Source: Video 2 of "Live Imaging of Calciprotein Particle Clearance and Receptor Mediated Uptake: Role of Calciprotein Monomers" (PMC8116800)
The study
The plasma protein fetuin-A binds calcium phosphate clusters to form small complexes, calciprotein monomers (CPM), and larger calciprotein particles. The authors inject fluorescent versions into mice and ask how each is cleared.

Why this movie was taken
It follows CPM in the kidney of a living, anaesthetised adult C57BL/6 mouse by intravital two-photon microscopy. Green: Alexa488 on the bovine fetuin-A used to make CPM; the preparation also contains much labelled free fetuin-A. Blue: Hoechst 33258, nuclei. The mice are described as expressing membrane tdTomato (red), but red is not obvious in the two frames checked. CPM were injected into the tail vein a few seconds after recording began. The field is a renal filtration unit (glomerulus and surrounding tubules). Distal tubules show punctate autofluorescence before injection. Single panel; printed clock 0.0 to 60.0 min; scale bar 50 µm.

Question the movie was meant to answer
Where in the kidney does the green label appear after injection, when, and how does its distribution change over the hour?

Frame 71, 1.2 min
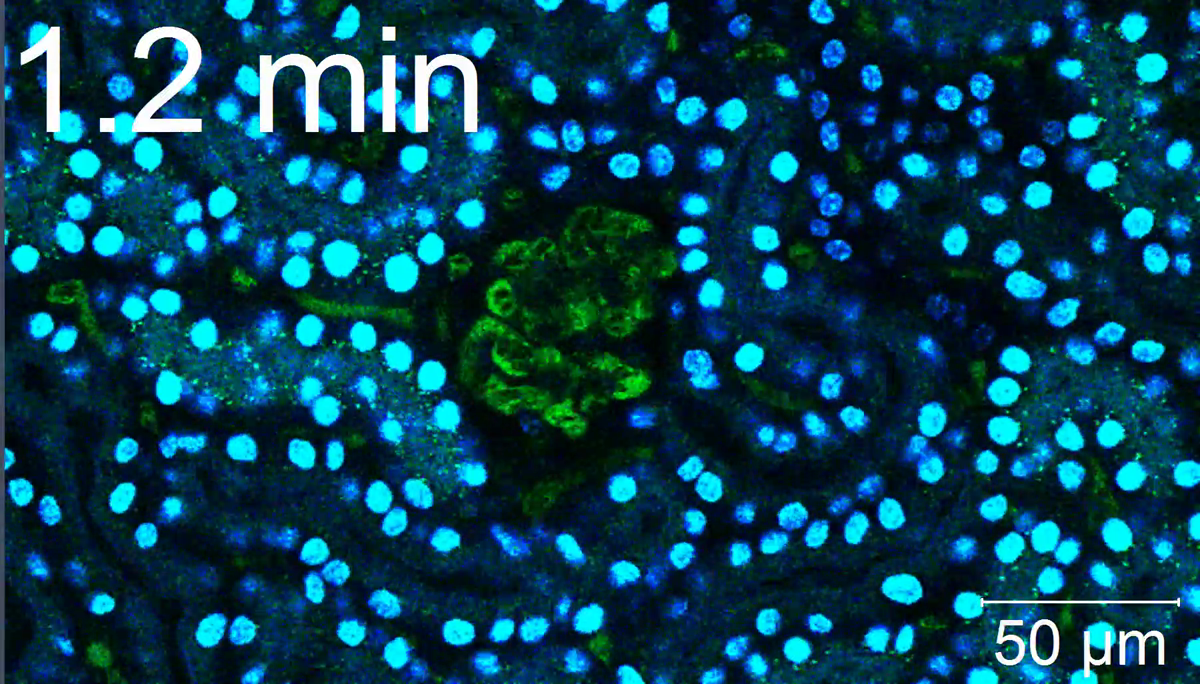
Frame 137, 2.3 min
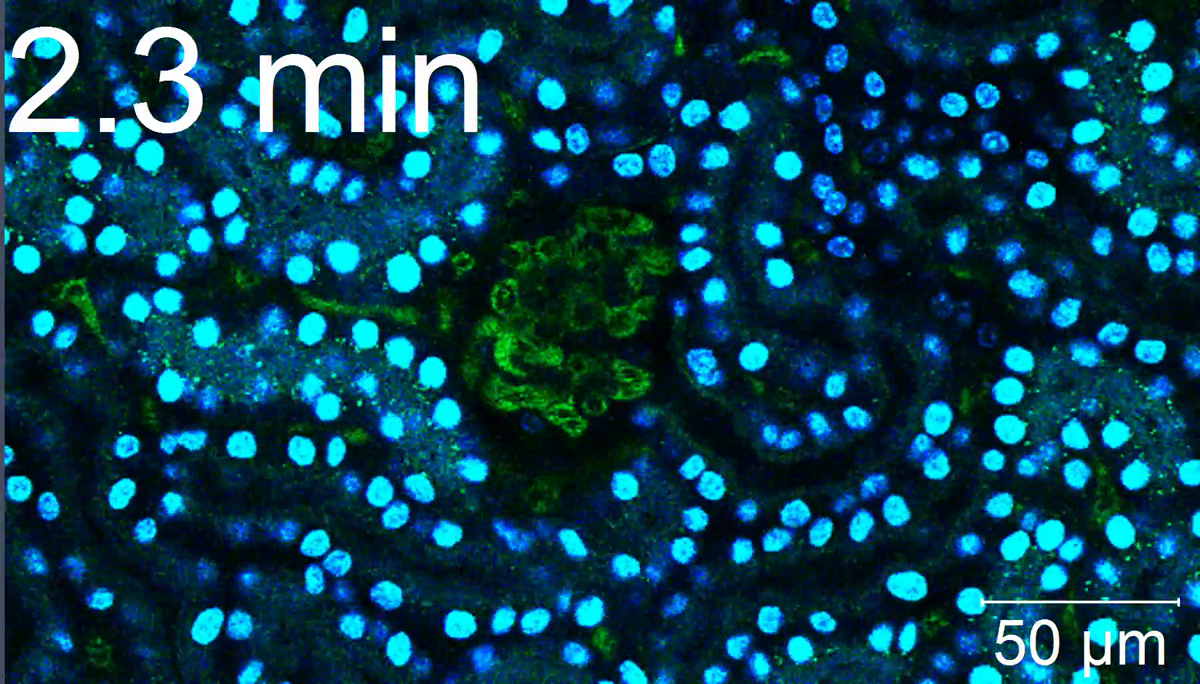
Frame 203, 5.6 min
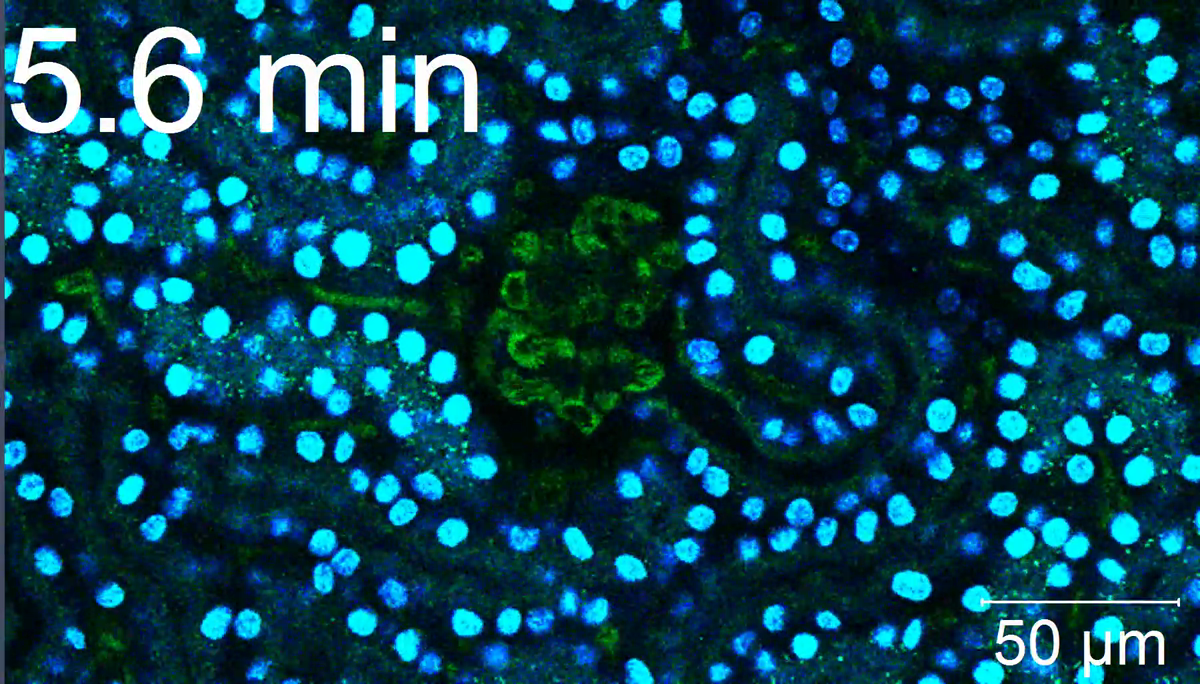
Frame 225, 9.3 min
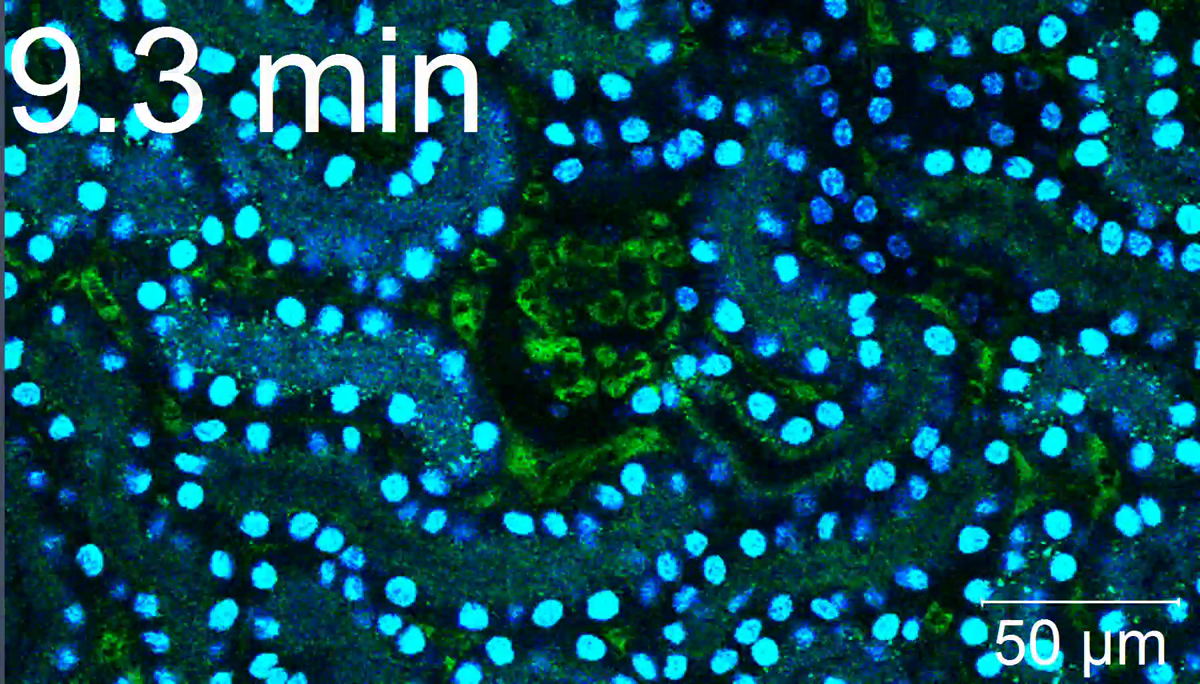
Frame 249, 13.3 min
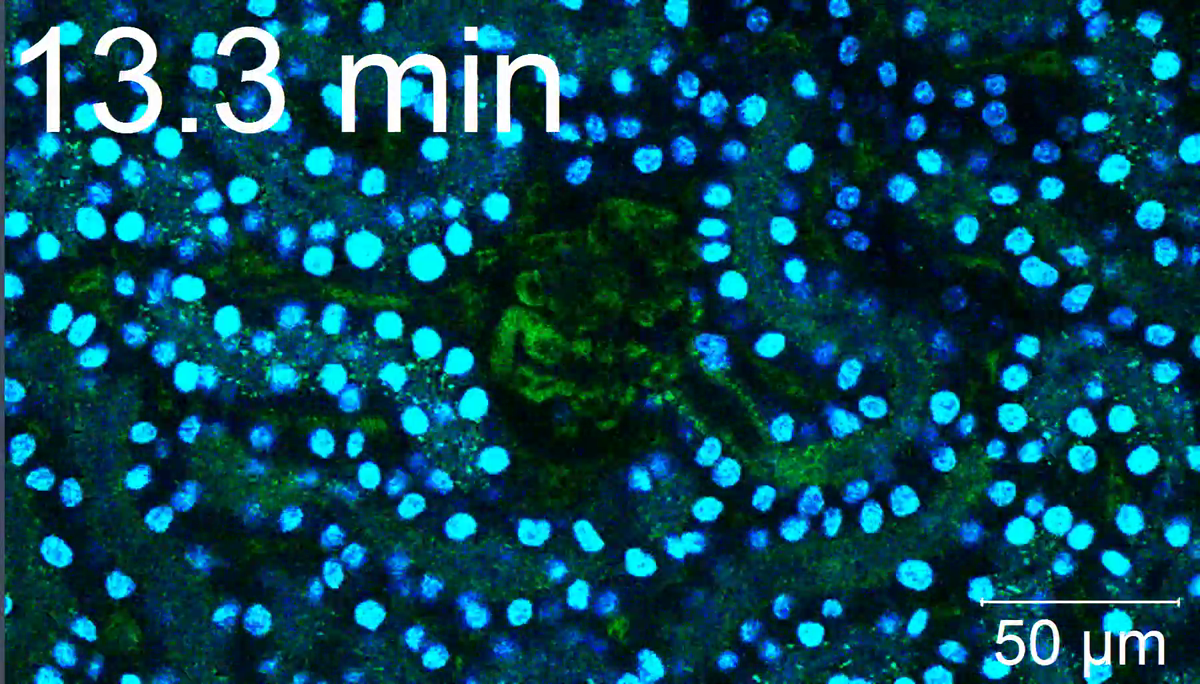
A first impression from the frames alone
Closed tubule lumens open as a travelling wave about 20 s after the bolus arrives, then close again over about ten minutes, mouth last. Seen: at 0.0 to 0.5 min the proximal lumens are closed. Dark slits open from about 0.6 min, first beside the glomerulus. They are wide at 2 to 3 min, fill in further from the tuft by 5.6 to 9.3 min, and persist only at the tubule mouth at 13.3 min. Nuclei barely move during opening. Known: well-filtering proximal tubules normally keep open lumens, and lumens collapse when filtration falls. Inference: this nephron may start in a low-filtration state (anaesthesia, pressure on the kidney), which the injected volume briefly relieves. If so, the capture measured here is that of a nephron whose flow changes during the assay. A confound not raised in the notes: frames come about 1 s apart until about 3.1 min (near frame 187), then 10 s apart. Opening therefore falls in the near-continuous scanning phase and closing follows the slower scanning, so a laser or heating effect must be excluded.

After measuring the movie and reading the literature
Kidney tubules open briefly after the tracer injection
In each of three kidney movies some closed kidney tubules open about half a minute or more after the dye injection and later narrow again, so tubule flow may be changing while clearance is being measured; what causes this was not tested.

The decisive tests are missing: no movie has a vehicle bolus, a long scan before injection, or a measure of pressure or flow. What follows separates what is seen from what is guessed.

Seen. The proximal tubule is a soft tube held open by filtrate. At the start of movie 2 the lumens are closed or nearly so. Label reaches the glomerulus at about 0.3 min. About 20 s later a dark slit opens at the tubule mouth and widens from 3 to 7 µm by 3 min. In 2 of 4 tubules opening moves along the tube at about 5-8 µm/s; in the other two there is no reliable direction. So the reader's wave holds for the tubule at the urinary pole and one other, and is weaker when half-darkening is used (Spearman 0.60 against 0.86). Closing is also seen: all four stretches away from the mouth are shut by frames 219-221 while the mouth is still 6 µm wide. The focus then jumps (frames 222-235), so closing at the mouth is uncertain.

The other movies repeat it. In movie 1 one tubule opens at about 0.8 min and partly recloses by 8 min while scanning stays at 1 s; sideways drift overlaps the open period, but the first open frames and the later closed ones show the same view. In movie 3, with free fetuin-A and no mineral, four tubules open between about frames 47 and 113; two reclose at 5-6 min, two at 23-33 min. That makes 9 measured tubules in 3 of 3 movies, picked because they opened. In movie 3 only 9 of 45 bright objects darken strongly.

Untested. I think the bolus, up to 200 µl, briefly raises filtration or tubular pressure (about 60%). Against a simple version: Bowman's space is already open before the bolus in movies 1 and 3, and the first tubule to open in movie 3 is not the one nearest the glomerulus. Laser heating is unlikely, because neighbours under the same scan stay shut, but opening always follows scan start too, so it is not excluded. I also looked for a link between opening and uptake and found none (n = 45, p = 0.25).

The source paper prints closed and open lumens in Figs 2 and 3A without comment; the text passages read do not mention it. Five supplementary TIFs remain unopened. The nearest paper opened, PMC9522658, lists collapsing tubules as an imaging artefact. What is left as new is the opening after a tracer bolus and its timing: a caution for this kind of assay rather than a new mechanism.

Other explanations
1. Laser scanning or heating (about 15%). For: opening always follows scan start as well as bolus; in movie 2, and for two tubules in movie 3, closing comes within a few minutes after scanning slows. Against: most objects in movie 3 (36 of 45) do not fall below 0.7 under the same scan; onsets there differ by over 60 s; one tubule in movie 1 narrows again by 8 min still at 1 s; two tubules in movie 3 stay open for 20 min or more at slow scanning.
2. Depth change (about 5%). For: nuclear correlation drops somewhat during opening in movie 2, and in movie 1 sideways shift overlaps the open period. Against: neighbouring tubules open at different frames; movie 3 correlation stays above 0.8; in movie 1, frames 57-81 (open) and 501-597 (narrowed) show the same view.
3. Dose chemistry: protein load or buffer (about 10%). Mineral is not required, as free fetuin-A does it too; the rest is untested.
4. Blood pressure, anaesthesia or a reflex to injection (about 10%). Untested.

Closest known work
Nearest: PMC9522658 (passages opened), intravital mouse kidney; datasets were checked for artefacts from "tissue changes such as collapsing tubules". Same: tubule collapse known as a confound. Left as new: opening after a tracer bolus, with timing, in 3 movies.
PMC8988037 (passages opened): volume status essential, infusion running, arterial pressure measured. Same: hydration matters. Differs: no lumen opening in the passages.
PMC9192459 (passages opened): single-nephron filtration; mean tubule diameter used. Differs: 10-30 µl tracer bolus, no diameter change reported in the passages.
PMC8210690 (passages opened): mean of five diameters. Differs: no change over time in the passage.
PMC5316407 (passages opened): related method paper; kidney exposed by gentle pressure on the abdominal wall. Differs: no lumen opening in the passages.
PMC11579514 (passages opened): same type of imaging with a bile-acid tracer; no lumen opening in the passages.
That lumens narrow when filtration falls is general knowledge; I did not find a paper to cite for it.

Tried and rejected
Closing as a mere result of slower scanning: 1 tubule in movie 1 and 2 in movie 3 speak against it; closing in movie 2 and of 2 tubules in movie 3 does follow slowing. Global depth step: rejected by staggered onsets. CPM-specific effect: rejected by movie 3. Wave in every tubule: failed in 2 of 4. Nearest-to-glomerulus first: not seen in movie 3. Opening predicts uptake: no relation (n = 45, rho -0.18, p = 0.25; late openness rho 0.10, p = 0.50), and one opened tubule gained almost no green (0.1); the segmentation is crude. One point in movie 3 on a diagonal tubule near the openers showed no red loss. The automatic centreline of the bottom tubule strayed, so it was redrawn by hand. Corrected since the first draft: 9, not 8, of 45 objects; the outer tubule in movie 2 closes later than I first wrote.

